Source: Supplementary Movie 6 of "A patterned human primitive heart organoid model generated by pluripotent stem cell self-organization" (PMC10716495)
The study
The authors grow heart organoids from human pluripotent stem cells, culture them from day 20 to day 30 in one of four media (control, MM, EMM1, EMM2/1), and compare their cells, structure, metabolism and electrical function.

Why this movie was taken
It is one of four matching calcium recordings, one per medium. It shows part of a live day 30 organoid, 100X magnification, grown in MM (maturation medium: RPMI/B27 plus fatty acids, L-carnitine and T3 hormone). No drug treatment is described. The line is not named for this movie; the paper's default is the human iPSC line L1. The dye is Fluo-4, a membrane-permeable calcium indicator that is brighter when calcium rises. Single panel, shown in false colour from dark purple (low) to yellow (high), as judged from the frames; there is no printed colour key. No clock or scale bar is visible, and the frame interval is not stated. About half of the 1000 frames are repeats. No structures are labelled.

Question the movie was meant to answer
Does the calcium signal in this organoid change over time, and if so, where and with what timing?

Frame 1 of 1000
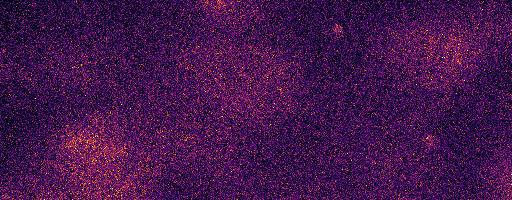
This heart organoid is a beating tissue built from human stem cells, in which cardiomyocytes normally sit among non-muscle cells. In cardiomyocytes generally, an action potential opens L-type channels, the entering calcium triggers further release from the sarcoplasmic reticulum through ryanodine receptors, and the myofilaments contract. SERCA and the sodium-calcium exchanger then clear the calcium, while gap junctions carry excitation to neighbours. Stem-cell-derived cardiomyocytes often pace themselves, so no stimulus is needed. MM supplies fatty acids, carnitine to carry them into mitochondria, and T3, which in other work promotes SERCA expression and faster calcium handling. The recording asks whether cytosolic calcium cycles here, and whether cells fire together or separately.

At this instant most of the tissue gives weak, grainy Fluo-4 signal, with broad brighter patches. At 100X, patches that fill a fifth or more of the field are probably single cells or small groups rather than whole regions of tissue, though no membrane is stained. The two small bright spots are less than a tenth of a patch in width, so they are more likely dye-rich granules or debris than cells. The tissue is probably between calcium transients, but one frame cannot establish that. Fluo-4 is not ratiometric, so a patch may hold more calcium or simply more dye. Only patches that rise and fall would reveal active cardiomyocytes.

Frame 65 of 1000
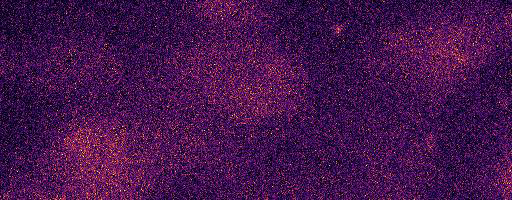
The organoid fires one calcium transient and twitches with it, so the tissue is excitable. Fluo-4 rises from rest to its peak between about frames 33 and 37 in the lower-left, central, upper-right and lower-right patches, and more weakly between them. It falls to half about nine frames after the upstroke, with a slower tail still fading at 65. The short rise and longer decay are expected if ryanodine receptors release calcium in a burst and SERCA and the exchanger clear it more slowly.

The patches reach half their rise within about one frame of one another, so the cells are tightly coupled, probably through gap junctions, and no starting point can be picked out. Both small spots are pulled farthest at about 43 and then return, as if carried by contracting muscle; they are probably passive.

Two smaller events stay local. The upper part of the lower-left patch brightens faintly near 9 and 27, and the right-hand edge of the central patch rises again near 57 while all other patches keep falling. These may be small releases from the sarcoplasmic reticulum without a new action potential, although the tissue is still relaxing at 57.

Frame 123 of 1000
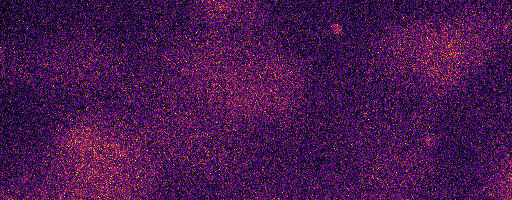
The organoid fires a second tissue-wide transient, after the right-hand edge of the central patch has fired alone. Fluo-4 there rises from about frame 81, peaks at 85 and has nearly faded by 95, while the other patches stay at rest. The frames do not show whether this site is one cell, part of one or a few. The rise appears at its upper end first and reaches the lower end about two frames later, whereas in the first shared beat both ends rose together. A calcium wave fed by spontaneous sarcoplasmic reticulum release would travel like this; a local action potential should fill the site more evenly, so store release is the likelier reading, not a proven one. The small spots do not move, so the release drives no visible wider twitch.

The upper part of the lower-left patch also starts to brighten by 97, just ahead of the shared upstroke near 99. All patches then peak at about 101, 64 frames after the first peak, and the central site joins, so it had recovered enough to respond. The upper spot shifts and returns. Signal is mostly cleared by 113 and near rest now. Two beats hint at pacemaking but do not establish a rhythm.

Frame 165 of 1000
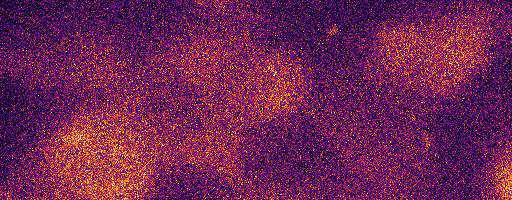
Two places release calcium on their own before the organoid's third shared transient. The upper part of the lower-left patch brightens sharply at about frame 139 and fades by 147, with the small spots still, so movement does not explain it. The right-hand site of the central patch then fires from 147, peaks at 151 and has largely fallen by 158, again with no visible twitch. Neither release spreads to the rest of the tissue.

Release from two separate places within one rest suggests that several cardiomyocytes here leak or discharge calcium spontaneously. Spontaneous sparks are known from other human stem-cell-derived cardiomyocytes [PMC3567046]. A poorly coupled group with its own pacemaking remains possible for the central site.

The shared upstroke comes at about 160, with a peak near 163, after the central site has mostly recovered. By 165 the patches are bright together, including one at the lower-right edge, the site fires again, and the upper spot shifts as the tissue twitches. Shared peaks at 37, 101 and 163 support a regular rhythm of about 63 frames.

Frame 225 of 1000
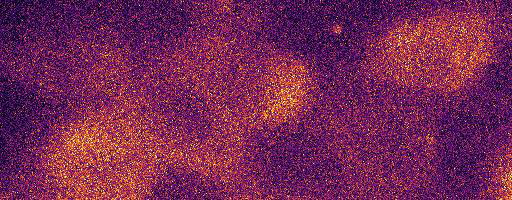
The organoid completes its third transient and starts a fourth, with calcium visibly leading contraction. Fluo-4 falls steeply by frame 175, yet the upper spot is still displaced and returns only by about 185. At frame 225 every patch is bright again while that spot has hardly moved. This is the lag expected when calcium must bind troponin before crossbridges pull, and force outlasts the calcium peak. The upstroke begins near 222, about 63 frames after the last, consistent with steady pacemaking.

Between beats the right-hand site of the central patch fires alone again, peaking at about 191 to 193 and gone by about 203. This discharge is weaker than those at 85 and 151, and it starts at the lower end and reaches the upper end about two frames later, the opposite direction to 85. Release that begins at different points and travels across the site fits a store-driven calcium wave better than one fixed pacemaker. It also comes only 30 frames after the shared peak, when the stores may be only partly refilled, which could explain its smaller size. Rested for 32 frames, the site then joins the new beat strongly.

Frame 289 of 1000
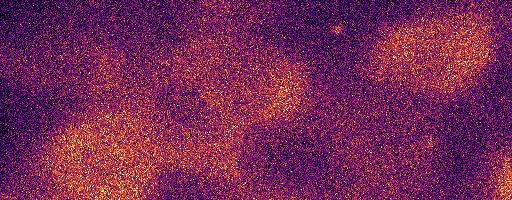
The organoid clears its fourth transient, rests, and fires a fifth, so the shared beat continues at its earlier pace. Fluo-4 drops steeply by frame 236, then fades more slowly. This two-phase decay would fit rapid SERCA uptake followed by slower removal, partly by the exchanger, though Fluo-4 buffering can also lengthen the tail. Both small spots are displaced at 236 and return by about 246, again showing force outlasting peak calcium.

The right-hand site of the central patch fires alone during this rest, rising from 259 to a peak at 263 and largely gone by 269, starting at its upper end and moving down. It starts to fire again at about 283, and the upper part of the lower-left patch brightens from about 281. At 285 both are bright while the rest of the tissue is still quiet; the shared upstroke follows at about 287. These releases could have helped to start the beat, or late rest may simply favour spontaneous release as stores refill. The beat is not early, which favours the second reading. At 289 all patches are bright and the spots have barely moved. The site stands out less than at 225, as expected if its stores or release channels are only partly recovered.

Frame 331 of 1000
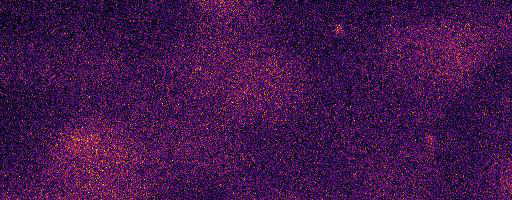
The organoid finishes its fifth shared beat and rests, and the right-hand site of the central patch again fires alone. Fluo-4 falls steeply by frame 296, while the upper spot is only then pulled farthest from its resting place, returning between 303 and 317. This supports the earlier reading that force develops and relaxes later than calcium.

The site brightens at its lower end by 315, fills by 317 and has mostly faded by 324, while the spots scarcely move. The upper part of the lower-left patch also brightens faintly near 313 to 315. Discharge only about 28 frames after the shared peak shows that the site's release machinery can reload well within one beat cycle. The delay after the preceding beat keeps changing, and so does the end at which the rise begins, which favours chance starts of spontaneous store release over a fixed afterevent or a steady local pacemaker.

Tissue elsewhere is near rest through 331, so the discharge did not spread. In models of heart muscle, resting neighbours joined by gap junctions drain the current from a few releasing cells [PMC13351706], so failure to spread does not require poor coupling.

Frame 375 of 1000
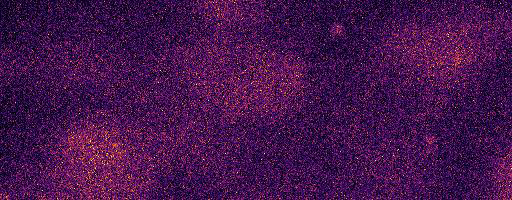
The organoid fires its sixth shared beat, so the local discharge at 317 did not visibly disturb the main rhythm. Before the beat, calcium rises in a crescent along the upper margin of the lower-left patch, peaking at about frame 339 and fading by 345, while the small spots stay still. This is local release in another place, and it too fails to spread. The shared upstroke comes at about 350, and by 353 all the patches and much of the tissue between them are bright. Shared peaks from 37 to 353 average about 63 frames apart, as expected if one dominant pacemaker, not located here, drives the coupled tissue.

The right-hand site of the central patch responds strongly 36 frames after firing alone. By 360 it barely stands out from its neighbours, while the lower-left patch remains clearly bright. The site rose at the same time as the others, so it probably clears calcium faster.

Both small spots have moved only slightly at 353, are farthest displaced near 360 as calcium falls, and are nearly back by 375. Contraction again lags calcium. No clear solitary discharge of the site follows yet.

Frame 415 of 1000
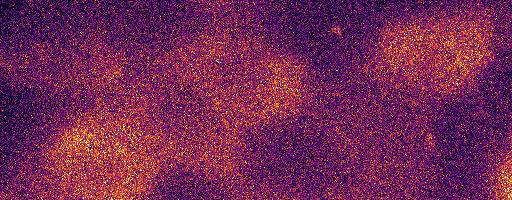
The organoid fires a seventh shared beat, 62 frames after the sixth, following a run of local calcium releases in different places. The upper part of the lower-left patch brightens at about frames 395 to 401. A small area just below the central patch follows at 401 to 405, and the band of cells between the lower-left and central patches at 407 to 411. The last two are neighbours and rise in order, so a slow calcium wave may have passed from one to the other, although separate releases could also fall in that order.

The right-hand site of the central patch starts to rise at 409 and is bright at 411, while the central patch beside it and the upper-right patch are still at rest. The shared upstroke follows at about 412. The site could have been the trigger, or its own late-rest release may have coincided with a beat that was due. By 415 the patches are bright and the small spots have hardly moved, so this is early in the beat, before most of the shortening.

So many separate sites releasing late in rest suggests generally loaded or leaky sarcoplasmic reticulum here, while the shared rhythm stays steady.

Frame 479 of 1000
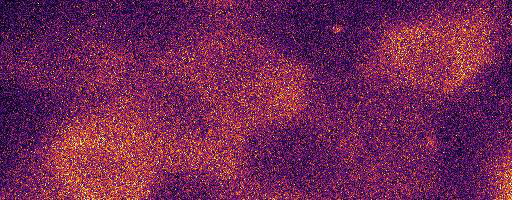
The organoid clears its seventh shared transient, rests, and fires an eighth, and the right-hand site of the central patch discharges just before this new beat. At frame 426 Fluo-4 is falling and both small spots are displaced, returning by about 436, so force again outlasts peak calcium. The site no longer stands out from its neighbours by 426, further evidence that it clears calcium quickly.

The site brightens at its lower end by 469, fills by 471 and is fading by 477, when the shared upstroke is only beginning. Its calcium therefore peaks about seven frames before the tissue rises, and nothing is seen spreading outward in between. A trigger is not excluded, since current can pass ahead of any visible calcium. But the beat arrives about 65 frames after the last upstroke, no earlier than usual, and several earlier discharges were followed by no prompt beat, so coincidence is likelier.

The site joins the eighth beat less strongly than the seventh. Eight to ten frames after its own discharge, its release channels or stores are probably only partly recovered.

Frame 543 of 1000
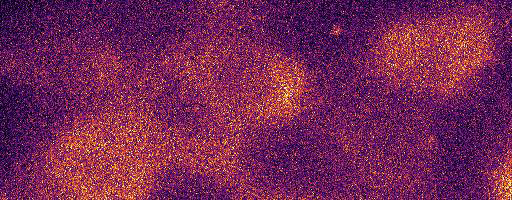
The organoid clears its eighth shared transient, rests, and fires a ninth, with two local releases on the way. Fluo-4 drops steeply by frame 490, when the upper spot is clearly displaced, then settles towards rest as that spot returns. Shared intervals have stayed between about 61 and 66 frames with no trend, so the pacemaker is neither slowing nor quickening.

The right-hand site of the central patch fires alone from about 521, starting at its lower end, is brightest near 525 and has nearly faded by 535. The upper part of the lower-left patch then brightens at 535 to 537 and is fading when the shared upstroke comes at about 540. The tissue is still at both moments, so these are calcium releases rather than movement. Neither spreads.

At 543 the site outshines its neighbours, unlike at 479. It had about 18 frames to recover this time, against about 10 then, which supports the idea that a recent discharge leaves its stores or release channels partly unrecovered. The upper spot has barely shifted, so shortening is only beginning.

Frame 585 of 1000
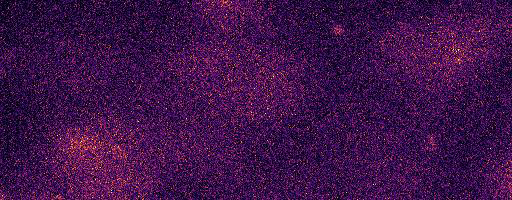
The organoid finishes its ninth shared beat and rests, and closer sampling puts its calcium decline and relaxation in order. Fluo-4 is already falling at frame 550, when both small spots are near their farthest displacement. By 557 most of the rise is gone while the spots are only partway back, and they are nearly home by 564. Crossbridges therefore still hold force as SERCA and the exchanger clear calcium. The steep phase takes about 14 frames, under a quarter of the usual cycle, and a small residual fade follows. T3 may favour such clearance, but this movie alone cannot show that.

The right-hand site of the central patch, brightest at 543, already blends into its neighbours at 550 while the lower-left and upper-right patches remain clearly raised. All of them began to rise within a frame of one another, so the difference is faster local loss of calcium rather than an earlier start. The site shows no solitary discharge through 585, so its own release has not yet recurred in this rest.

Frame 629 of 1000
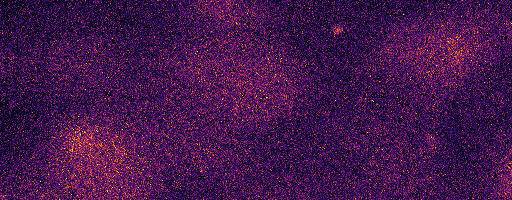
The organoid fires its tenth shared beat, and the right-hand site of the central patch again discharges just before it. First the upper part of the lower-left patch brightens briefly at about frame 591. The central site is quiet at 597, bright at its lower end at 599 and over most of its length at 601, while the other patches stay near rest. The shared upstroke arrives at about 602, so the local release is still rising when the beat overtakes it.

The site could have triggered this beat or been reached first by the shared excitation. But the calcium crosses the site from end to end over one to two frames, whereas shared beats lift both ends together, which looks more like its own wave cut short by the beat. The beat is not early, and solitary discharges elsewhere in the cycle were not followed by one, so chance overlap remains plausible. At 607 the site no longer outshines its neighbours, consistent with incomplete recovery of its stores or release channels.

Calcium falls through 614 and is mostly cleared by 622. The upper spot is farthest displaced near 611 to 614 and home by 629, so force again outlasts peak calcium.

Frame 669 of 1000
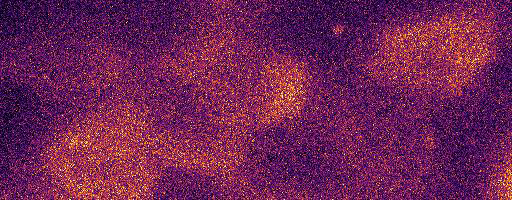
The organoid rests and then fires its eleventh shared beat, after the right-hand site of the central patch has completed another solitary discharge. The upper part of the lower-left patch brightens faintly near frame 631. The central site is quiet at 642, bright at 649 and largely dim by 656, while the other patches and both small spots scarcely change. At 662 the whole tissue is near rest, so the shared beat at 669 is not a direct continuation of that discharge. Delays from solitary to shared peak now range from about 4 to 36 frames with the beats on time, so the site is unlikely to be the trigger. Spontaneous store release during rest explains this spread better than a second steady pacemaker.

At 669 the site again stands out strongly, 20 frames after firing alone, unlike at 479 and 607, after shorter rests. Its stores or release channels therefore recover substantially between about 10 and 20 frames. The spots have hardly moved, so calcium again leads shortening.

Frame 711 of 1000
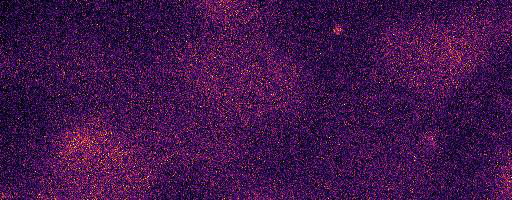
The organoid clears its eleventh shared transient and relaxes. By frame 676 Fluo-4 is already well down while the upper spot is farthest displaced. The spot is partway back at 683, when most of the calcium rise is gone, and home by about 690 to 697. Force therefore again outlasts the calcium that triggered it, with only a slight late fade through 711.

Clearance is uneven across the tissue. The band of cells between the lower-left and central patches, bright at 669, loses most of its signal by 676, as does the right-hand side of the central patch, while the lower-left and upper-right patches stay more clearly raised. Rapid local decline is thus not unique to that site. All these places rise together, so stronger SERCA or exchanger activity is likelier than earlier activation, though movement of the cells during the twitch may contribute.

The upper part of the lower-left patch brightens slightly near 701 and fades by 705, with the tissue already still, probably another small local release. The right-hand site of the central patch stays quiet through 711.

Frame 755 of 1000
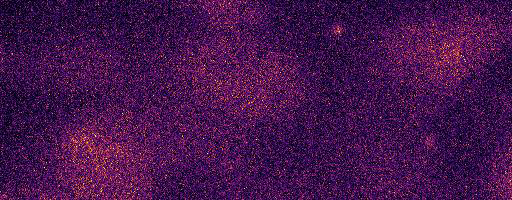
The organoid fires its twelfth shared beat on schedule, about 63 frames after the last, and the right-hand site of the central patch again discharges just before it. The site rises from frame 721, peaks at 725 and is already fading at 729 while the other patches stay at rest. The shared upstroke follows at about 730, and by 733 the whole tissue is bright. The site is only modestly brighter than its neighbours there, again as if partly unrecovered.

The site has now released calcium by itself in every rest since the first beat, most often within about 20 frames before the next one but sometimes more than 30. In models of cardiac cells, spontaneous release is effectively impossible just after a beat, while the stores refill, and then starts at random [PMC3656860]. That would give the quiet early part of most rests, the scatter of later discharges, and no need for a second pacemaker.

Calcium falls by 740, when the upper spot is still near its farthest displacement, and is mostly cleared by 748. The spot is home by 755, so relaxation again trails clearance.

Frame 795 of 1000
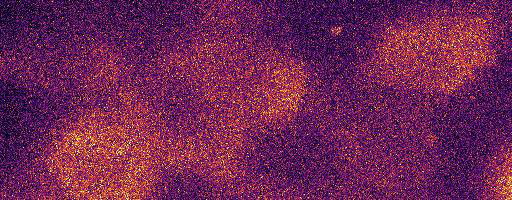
The organoid rests, and two local releases precede the thirteenth shared beat. The upper part of the lower-left patch brightens at about frames 767 to 771 while the tissue is still, and fades by 775. The right-hand site of the central patch then rises by 781, peaks at 783 and fades in place by 791. The rest of the central patch stays at its resting level throughout, so the release does not pass into the adjoining tissue. The calcium rise may be confined by a cell border, or the neighbours may not be brought to threshold; the movie cannot tell these apart.

The shared upstroke comes at about 793, and by 795 all patches are bright, about 63 frames after the last beat, so the discharge did not visibly advance it. The site outshines its immediate neighbours roughly 12 frames after firing, though less than after its longest rests, so recovery is probably partial by then. The upper spot has barely moved, placing 795 early in the twitch.

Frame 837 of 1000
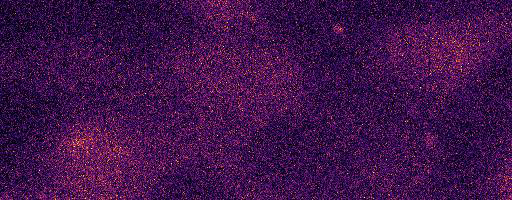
The organoid clears its thirteenth shared transient, relaxes, and stays near rest through frame 837, repeating the earlier cycle with no change in rhythm. At 802 Fluo-4 is already falling while both small spots are near their farthest displacement; by 809 most of the rise is gone but the spots are only partway back, and they are nearly home by 816 to 823. Crossbridges again hold force while calcium is removed.

The right-hand site of the central patch blends into its neighbours by 802, while the lower-left patch stays clearly raised, again suggesting faster local clearance. The upper part of the lower-left patch brightens at 815 to 817 while every other area is still fading, and drops again by about 821. The tissue has almost finished relaxing and the same place has brightened in earlier rests with the tissue quite still, so a small local calcium release is the likelier explanation, although returning movement cannot be excluded here.

The central site shows no solitary discharge so far in this rest, as expected while its stores refill, and the next shared beat is not yet due.

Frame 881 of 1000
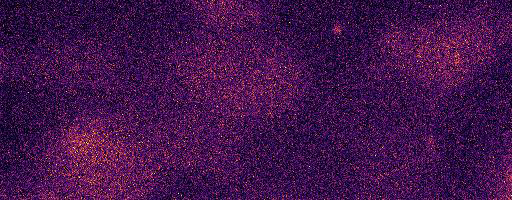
The organoid fires its fourteenth shared beat, and the right-hand site of the central patch starts just ahead of it. The site is quiet at frame 849, begins to rise at 851 and is clearly bright at 853, mostly in its upper and middle parts, while the other patches are still at rest. The shared upstroke follows at about 855, and by 859 every patch is bright, about 62 frames after the thirteenth beat.

A lead of only one or two frames does not separate a local release overtaken by the beat from a site that is excited slightly early. In several other beats the site rises with everything else, however, and here its lower end lags, so its own release is the likelier start. The beat is on time whether the site leads by two frames or by thirty, which still argues against it as the pacemaker.

The upper spot is farthest displaced near 863 to 866 as calcium falls, and nearly home by 881, so force again trails clearance.

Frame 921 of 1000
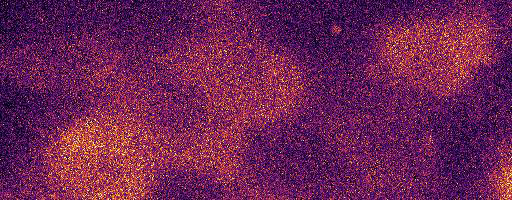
The organoid rests, then fires its fifteenth shared beat, after two local releases. The upper part of the lower-left patch brightens at about frames 899 to 901 and fades by 908, with the tissue still, so this is a small local calcium release rather than movement. The right-hand site of the central patch is quiet at 909, rises from its lower end at about 912, reaches its upper end some two frames later and is still bright at 917, while every other patch is at rest. The shared upstroke comes at about 918, and by 921 all patches are bright, about 63 frames after the fourteenth beat, while the upper spot has begun to shift only slightly.

The local rise crosses the site over about two frames, whereas the shared beat fills the tissue almost at once. This again fits a store-driven calcium wave that a normal beat happens to overtake. The site joins that beat only modestly, fitting incomplete recovery.

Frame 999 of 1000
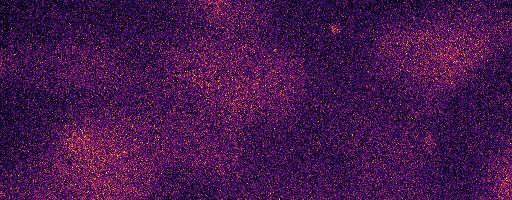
The organoid clears its fifteenth shared transient, rests, and fires a sixteenth, with an upstroke near frame 980, a peak near 983 and calcium mostly cleared at 999. The sixteen peaks average about 63 frames apart, so one dominant pacemaker, never located here, kept a steady rhythm. Peak height has fallen slightly since the start, along with the resting signal, which probably reflects bleaching rather than fatigue. At 986 the upper spot is already clearly displaced, and it is only partway home at 999, so contraction again outlasts the calcium peak.

The right-hand site of the central patch discharges alone at about 947 to 957, peaking near 951 and starting at its lower end, only 30 frames after the shared peak and 32 before the next. It then outshines its neighbours in the sixteenth beat, as expected after a longer recovery. A discharge this early breaks any suggestion that the site is locked to the shared beat; spontaneous, variable store release remains the best reading.

The upper lower-left patch also brightens slightly near 941 and 959 with the tissue still, again small local releases.

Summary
This heart organoid works as a self-pacing, coupled muscle with local calcium releases between its beats. In cardiomyocytes generally, excitation admits calcium, the sarcoplasmic reticulum releases more, myofilaments shorten, and SERCA and the exchanger restore rest. Here, without described stimulation, Fluo-4 rises together in the lower-left, central, upper-right and lower-right patches sixteen times, peaking from about frame 37 to 983, 63 frames apart (onset intervals 61 to 65) with no trend. The kymograph, taken through the lower-right edge, shows the same sixteen bands. Signal rises in about four frames and falls to half about nine frames after the upstroke, followed by a slow tail; peaks shrink slightly, probably through bleaching. The small spots, carried by the tissue, are displaced most about four to six frames after peak calcium. The right-hand site of the central patch also fires alone in every rest after the first beat, most clearly at 85, 151, 193, 263, 317, 471, 525, 649, 725, 783 and 951; at 285, 411, 600, 853 and 914 it runs straight into the beat. The upper lower-left patch releases too (139, 339, 399, 537, 767, 901). The dominant pacemaker was never located.

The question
Yes, calcium changes over time, and the movie answers the question well in relative terms. It cycles in all patches about every 63 frames; compare rest at 1 and 755 with beats at 289 and 543. Patches reach half their rise within about one frame of one another, so the order between them is below the time resolution and no wave across the field is seen. Local releases are added at two main sites, and once in the band between patches (407). Rate in seconds cannot be given, because the frame interval is unstated. Fluo-4 is not ratiometric, so absolute calcium is unknown. One recording cannot show what MM medium contributed.

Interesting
First, solitary discharges of the central site come at variable times, roughly 3 to 36 frames before the next beat, and often cross the site over about two frames, from the upper end (85, 263) or the lower (317, 914), whereas shared beats lift both ends together. This favours spontaneous store release spreading as a calcium wave over a second pacemaker; local firing is certain, mechanism moderately supported. In models, such release is suppressed while stores refill and then random [PMC3656860], and resting neighbours absorb its current [PMC13351706]. Faster imaging with a voltage dye, and ryanodine-receptor or pacemaker-current block, would test it.

Second, the site joins beats more strongly the longer it has rested since its own discharge (weak after 10 frames at 481, strong after 32 at 225), a correlation that holds over fifteen beats. This suggests incomplete recovery of stores or release channels. Paired stimulation at set delays, with caffeine to measure store content, would test it.

Third, the upper lower-left patch brightens repeatedly between beats with the tissue still, so local release is well supported there. At 100X the patches may be single cells, which would make these subcellular events; a membrane stain and scale would settle that. Comparing such events across the four media would show whether MM matters.

